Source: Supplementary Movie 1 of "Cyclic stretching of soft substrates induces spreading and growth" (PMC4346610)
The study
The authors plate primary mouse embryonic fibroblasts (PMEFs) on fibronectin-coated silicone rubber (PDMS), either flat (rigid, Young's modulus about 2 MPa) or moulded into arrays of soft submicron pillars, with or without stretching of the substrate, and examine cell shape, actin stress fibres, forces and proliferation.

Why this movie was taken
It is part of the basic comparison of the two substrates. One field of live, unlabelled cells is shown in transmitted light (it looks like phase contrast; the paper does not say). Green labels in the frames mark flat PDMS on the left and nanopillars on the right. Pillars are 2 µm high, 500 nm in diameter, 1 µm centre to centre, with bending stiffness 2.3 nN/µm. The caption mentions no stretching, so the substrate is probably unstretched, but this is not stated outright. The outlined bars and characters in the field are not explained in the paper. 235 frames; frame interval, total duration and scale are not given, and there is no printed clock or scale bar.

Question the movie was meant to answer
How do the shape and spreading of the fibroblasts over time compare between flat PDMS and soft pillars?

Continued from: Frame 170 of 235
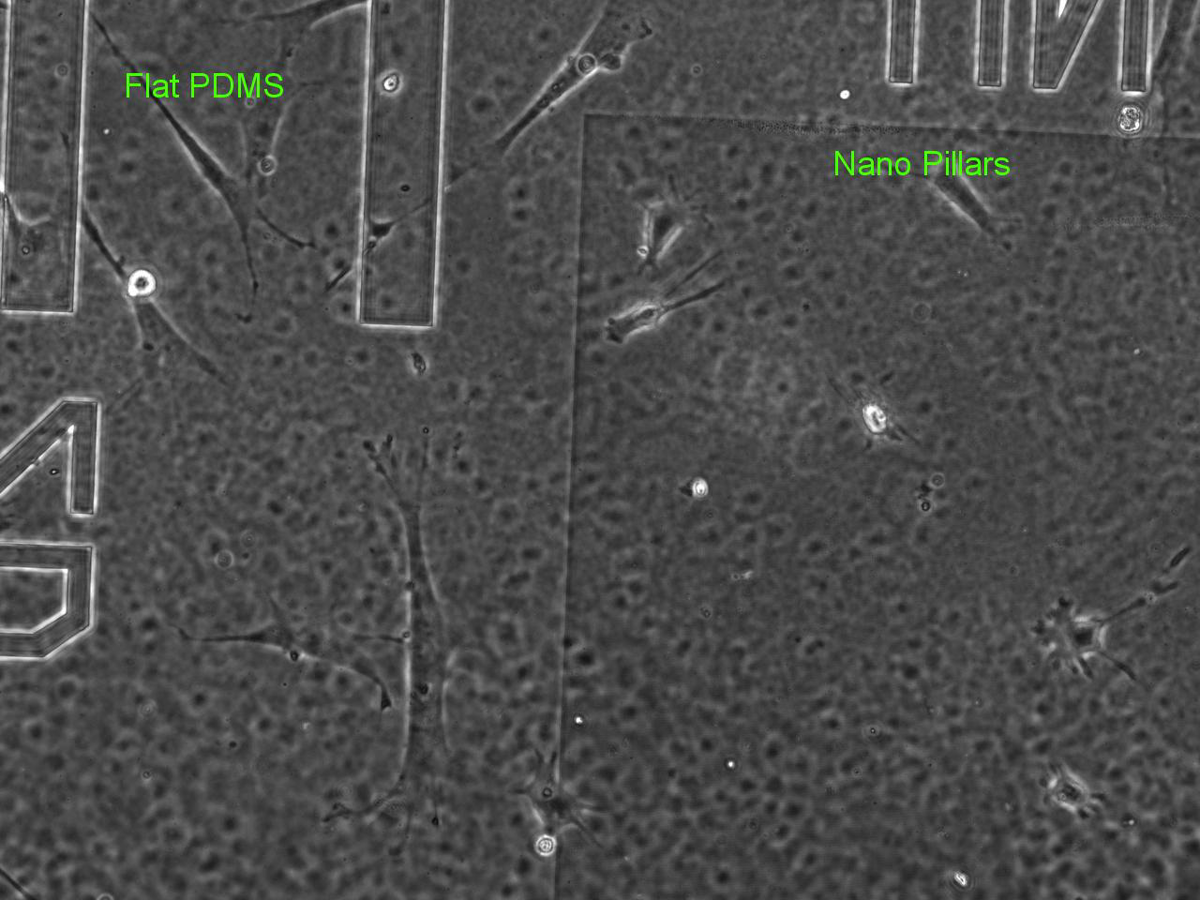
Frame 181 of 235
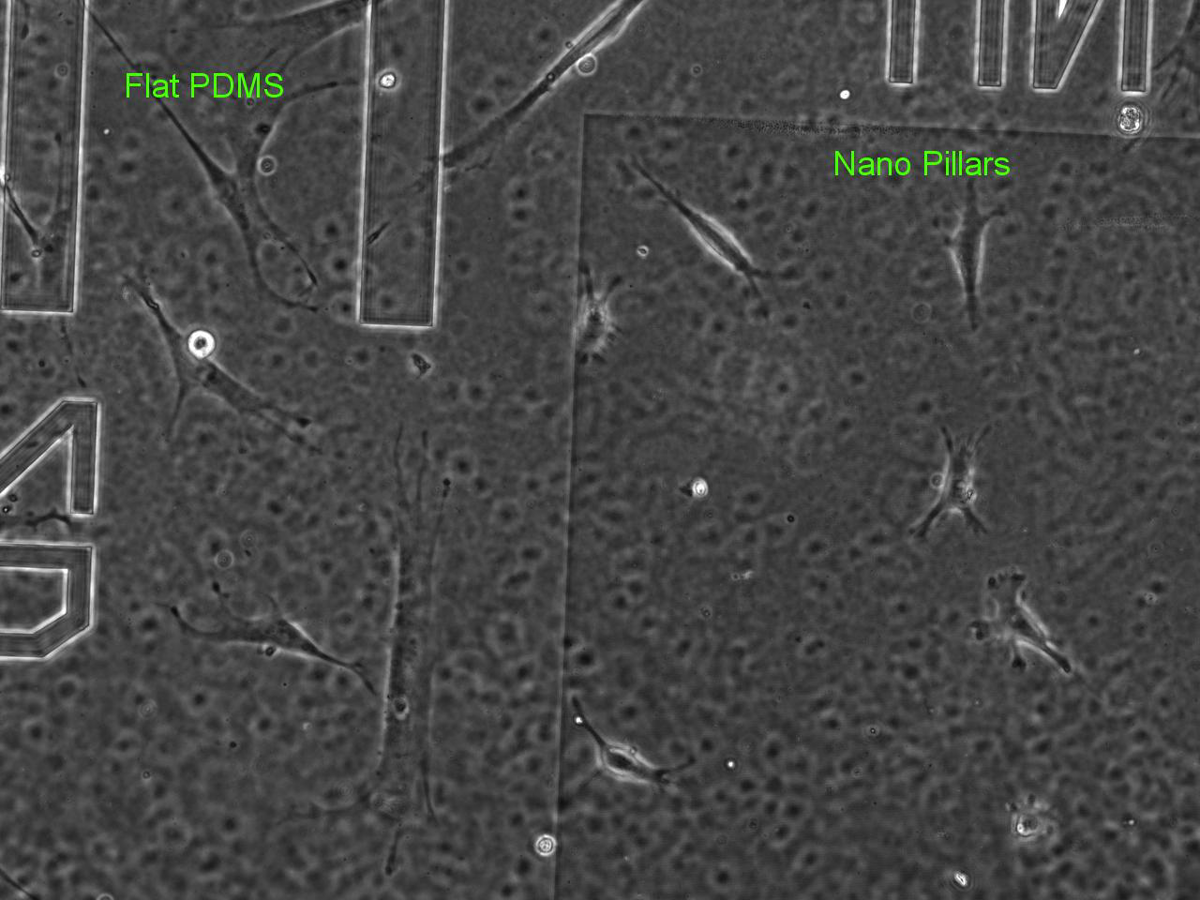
The fibroblasts on the pillars can sometimes build and hold a long shape, though most still cycle through collapse. The small triangular cell that crossed from flat PDMS stretches without visible rounding into one of the longest spindles on the array, weakening my suggestion that it is intrinsically unstable. Its end adhesions probably now match myosin tension.

Its neighbour by the boundary rounds abruptly, stays round for several frames, then respreads as one spiky patch. With no daughters visible, adhesion loss remains likelier than mitosis. The central cell elongates, rounds and rebuilds across a new axis, ending four-armed with concave sides. The other right-hand cells also round and respread, and the lower boundary cell moves onto the pillars, rounds, then becomes bipolar.

On flat PDMS, the long spindle stays extended while its contacting neighbour slightly shortens, neither rounding. The angular body near the diagonal cell's tail shrinks to a strand, favouring a stuck fragment over part of a neighbour. The round body travels with its carrier.

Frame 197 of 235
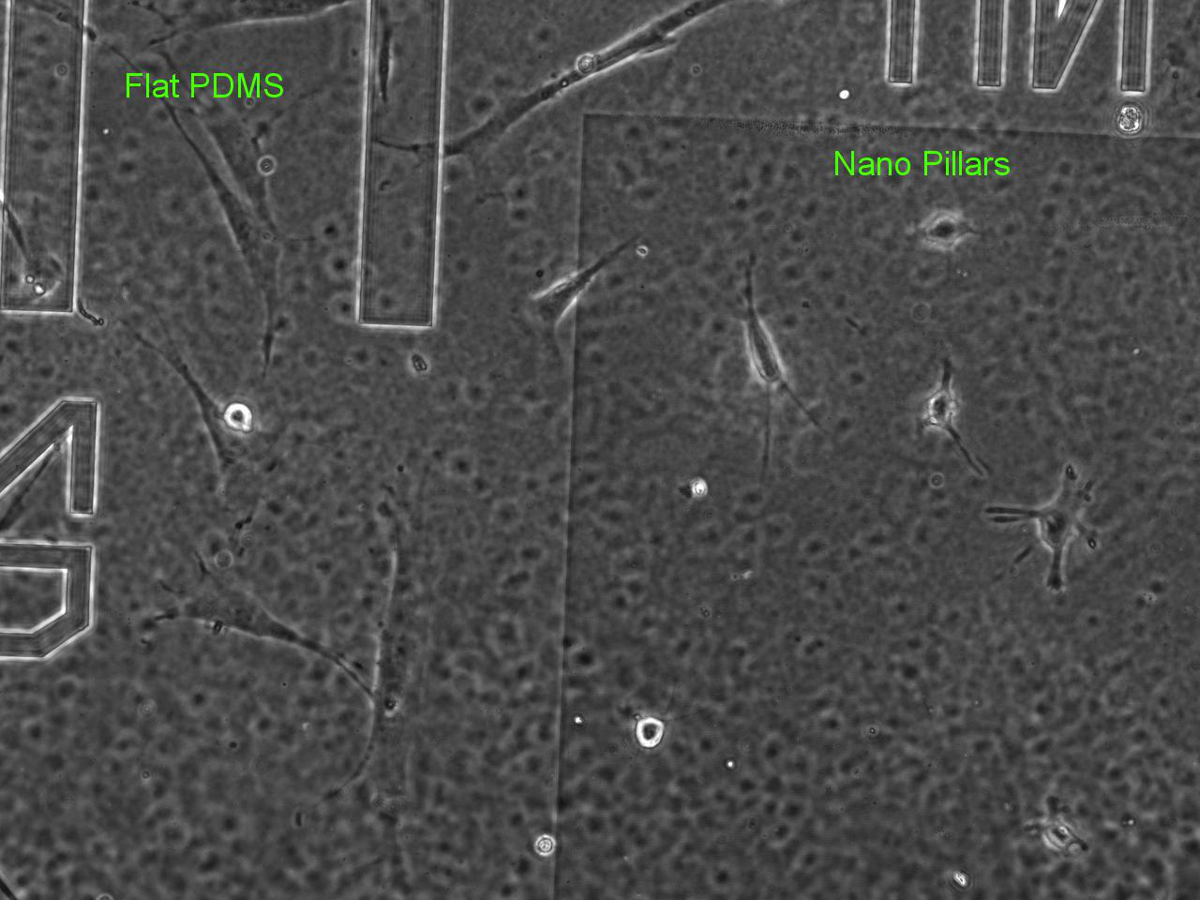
The fibroblasts on the pillars again show that length is not stable anchorage. The long spindle I suggested had balanced tension with adhesion collapses to a bright body with a trailing strand, briefly respreads, rounds again, then rebuilds a spindle with a forked end, so that balance was brief. The lower boundary cell loses its arms and ends bright and round, too recently to separate adhesion loss from mitosis. The central cell rounds near frame 183 and re-elongates on a new axis within a few frames. Later its body compacts again while one long process stays out, so adhesions probably release locally as well as all at once. Its right-hand neighbour goes from elongated to many-armed without rounding.

The upper boundary cell elongates, rounds, then respreads across the edge, its broad end on flat PDMS, where firmer traction may help it.

On flat PDMS, the round body's carrier narrows as it moves, and the upper branched cell tapers to one tip. The long spindle stays stretched though fainter, probably thinner, and still touches its neighbour. A rounded cell in the bar apparently respreads into a spindle, so rigid-side rounding is reversible too.

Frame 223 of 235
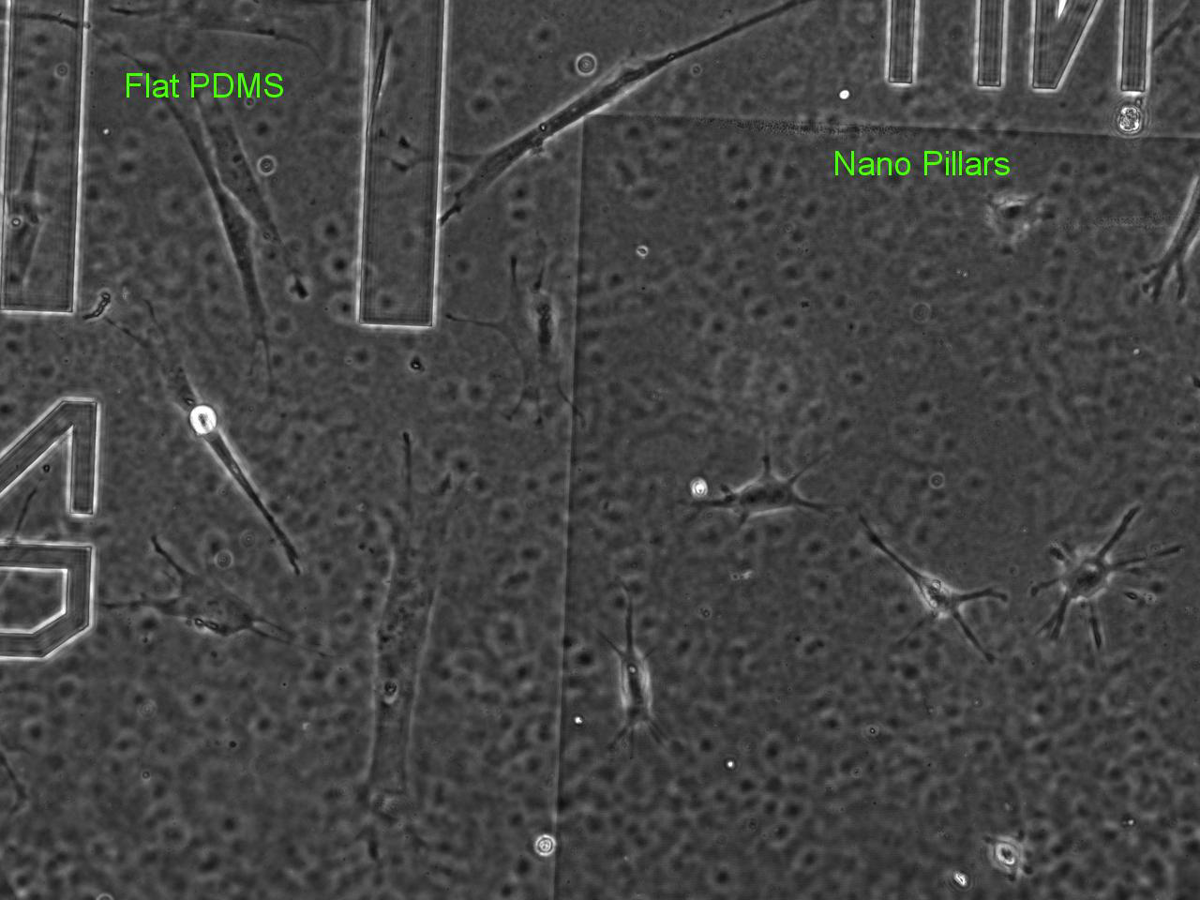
The fibroblasts on the pillars keep cycling, whereas those on flat PDMS reshape without rounding. The lower boundary cell respreads as one star-shaped cell with long thin arms, rounds again and becomes bipolar, so adhesion loss now explains its rounding better than mitosis. The former long spindle collapses onto a trailing strand and stays compact for several frames. It rebuilds a spindle farther along the array, rounds and re-extends again, then ends as a concave-edged, many-armed cell. The central cell rounds alone near frame 207, and again near frame 212 just as this neighbour respreads toward it, so contact may contribute but is not needed. Their right-hand neighbour shifts between star and bipolar forms, but it too compacts, briefly near frame 203 with its arms still out and near frame 208 into a thick, bright body. Many arms therefore do not prevent collapse.

The upper boundary cell leaves the pillars without visible rounding and spreads slender arms on flat PDMS, supporting a substrate effect, though one cell cannot prove it. The round body's carrier lengthens greatly. The long flat cell broadens while staying faint, supporting thinning by spreading, and its neighbour withdraws from contact, becoming smaller and many-armed: flat cells shrink too, but this one does so without collapsing.

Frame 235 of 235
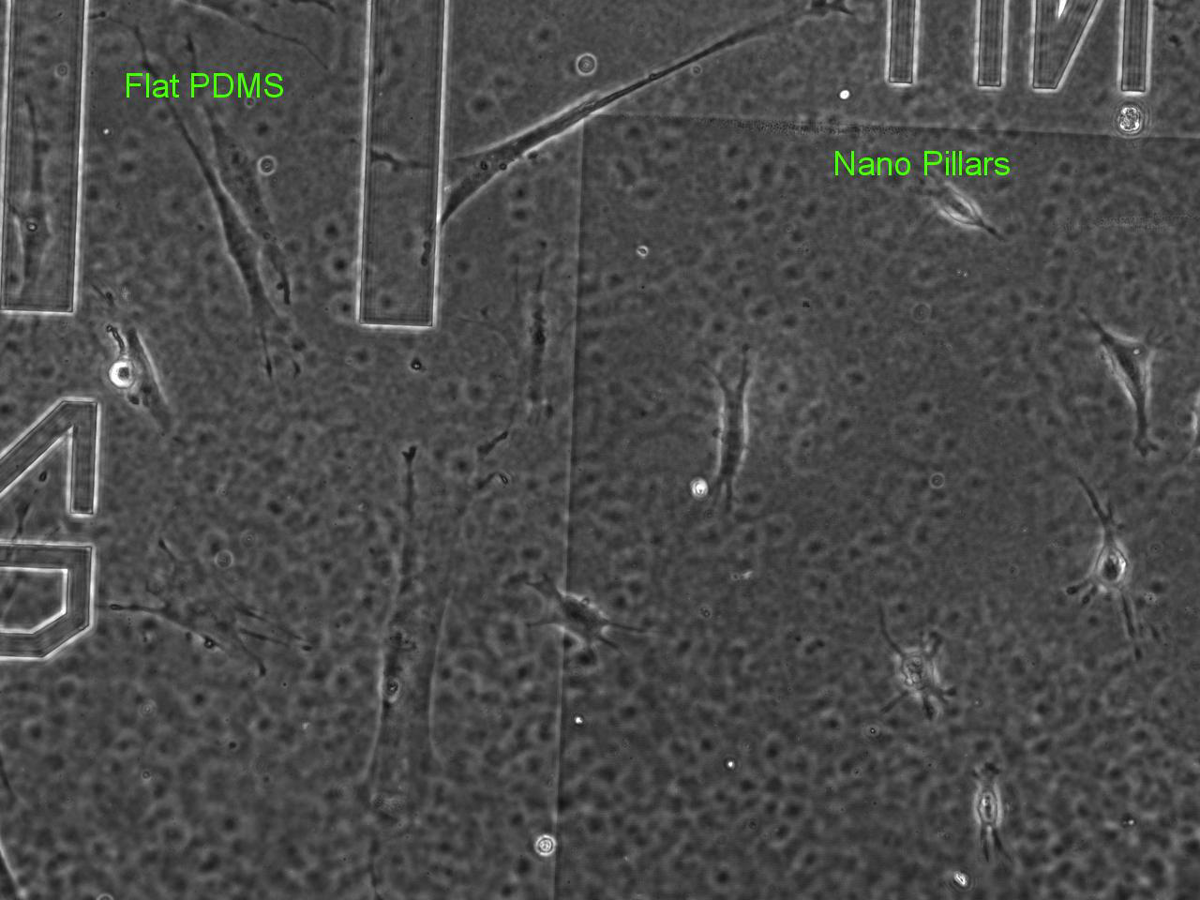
The fibroblasts end as they have behaved since diverging: pillar cells repeatedly lose and rebuild small shapes, while flat-PDMS cells mostly keep longer ones. The central, lower boundary, lowest and far-right pillar cells all round and respread, none with visible daughters, so adhesion loss under myosin tension remains likelier than mitosis. The former long spindle holds a three-cornered form for several frames, then collapses to a compact oval near frame 232 and respreads as a bipolar cell on another axis within a frame or two. The lower boundary cell finishes straddling the edge. The star-shaped cell compacts its body again while several arms stay out, so multiple arms do not secure its shape.

Flat PDMS is not fully protective: the round body's carrier abruptly shortens to a small, unrounded cell, and the upper boundary cell loses its slender arms, weakening my use of it as evidence for rigid-side stability. The long diagonal and broad faint cells stay extended.

Overall, flat PDMS favours longer, steadier spreading, but the movie cannot separate pillar softness from topography.

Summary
Fibroblasts spread by pushing actin-rich margins outward, anchoring them through integrins on fibronectin, and pulling with myosin; shape lasts only if adhesions bear that pull. These molecules are unlabelled here, so the mechanism is inferred. At frame 1 most cells are round on both substrates, and by frames 2–3 some flatten on each, so early spreading does not require a rigid surface. Polarity does not either: two pillar cells are elongated by frames 6–9, but both round soon after. By frame 33 the substrates diverge: flat-PDMS cells become polygonal or spindle-shaped, and by frames 105–170 some are very long with branched ends. From frame 81 on, their typical long dimension is about 1.5 to 2 times that of pillar cells. Pillar cells round and respread through frame 235: about 65 rounding episodes were counted on or at the edge of the pillars after frame 33, mostly lasting one or two frames, against roughly ten or fewer on flat PDMS. None of those on the pillars yields visible daughters, so contraction outpacing adhesion is likelier than mitosis. The contrast is not absolute: flat-side cells round (around frames 73–84 and 111), a small cell in the bar stays round for long spells, and a pillar cell briefly becomes a long spindle at frame 181. Frame interval is unknown, so rates cannot be given.

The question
The movie answers partly. Early spreading looks similar (frames 1–9). From about frame 33, fibroblasts on flat PDMS generally become longer and hold or gradually remodel their shapes, whereas those on pillars are smaller, often bipolar or star-shaped with concave edges, and collapse more often. Frames 105, 170 and 223 show the size difference; the sequences through frames 55–63, 135–152 and 197–235 show the instability. The counts are approximate: one field, few cells, some entering, leaving or crossing, and no scale. Outlined features complicate the flat side, and the persistently round body beside the characters was left out of the count. Pillar softness and the broken-up adhesive area change together, so the movie cannot say which matters.

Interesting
Pillar cells rebuild polarity, often along a new axis, after rounding (frames 55–70, 183–187, 232–235), and even many-armed cells collapse (frame 208). Protrusion and polarity machinery probably survives while anchorage fails. The cycling is clear; the cause is moderately likely. Imaging paxillin and actin with pillar deflection, with and without mild myosin inhibition, would show whether adhesion loss precedes collapse.

Some fibroblasts move from flat PDMS onto pillars (frames 128, 152–181), and at least one returns (frame 223). Cells elsewhere are known to migrate toward stiffer regions (PMC8637444), so rigidity may bias direction only weakly here, or topography may compete with it. Crossing is clear, but any bias is unknown. Tracking many crossings, including at boundaries with stiffer pillars of identical geometry, would test this.

Thinning processes on flat PDMS leave small bodies behind (frames 63, 79, 107), and a similar body on another tail later shrinks to a strand (frame 181). Strong rear adhesions may tear off membrane, although neighbouring cell parts are possible; confidence is moderate for the tail tip left at frame 107 and low for the others. Membrane and integrin labels, with calpain inhibition, could test this.

A flat-side cell compacts near frame 82, and by frame 90 two separate spread cells lie there. Division or a previously hidden cell could explain this; confidence is low, and a nuclear label would decide.

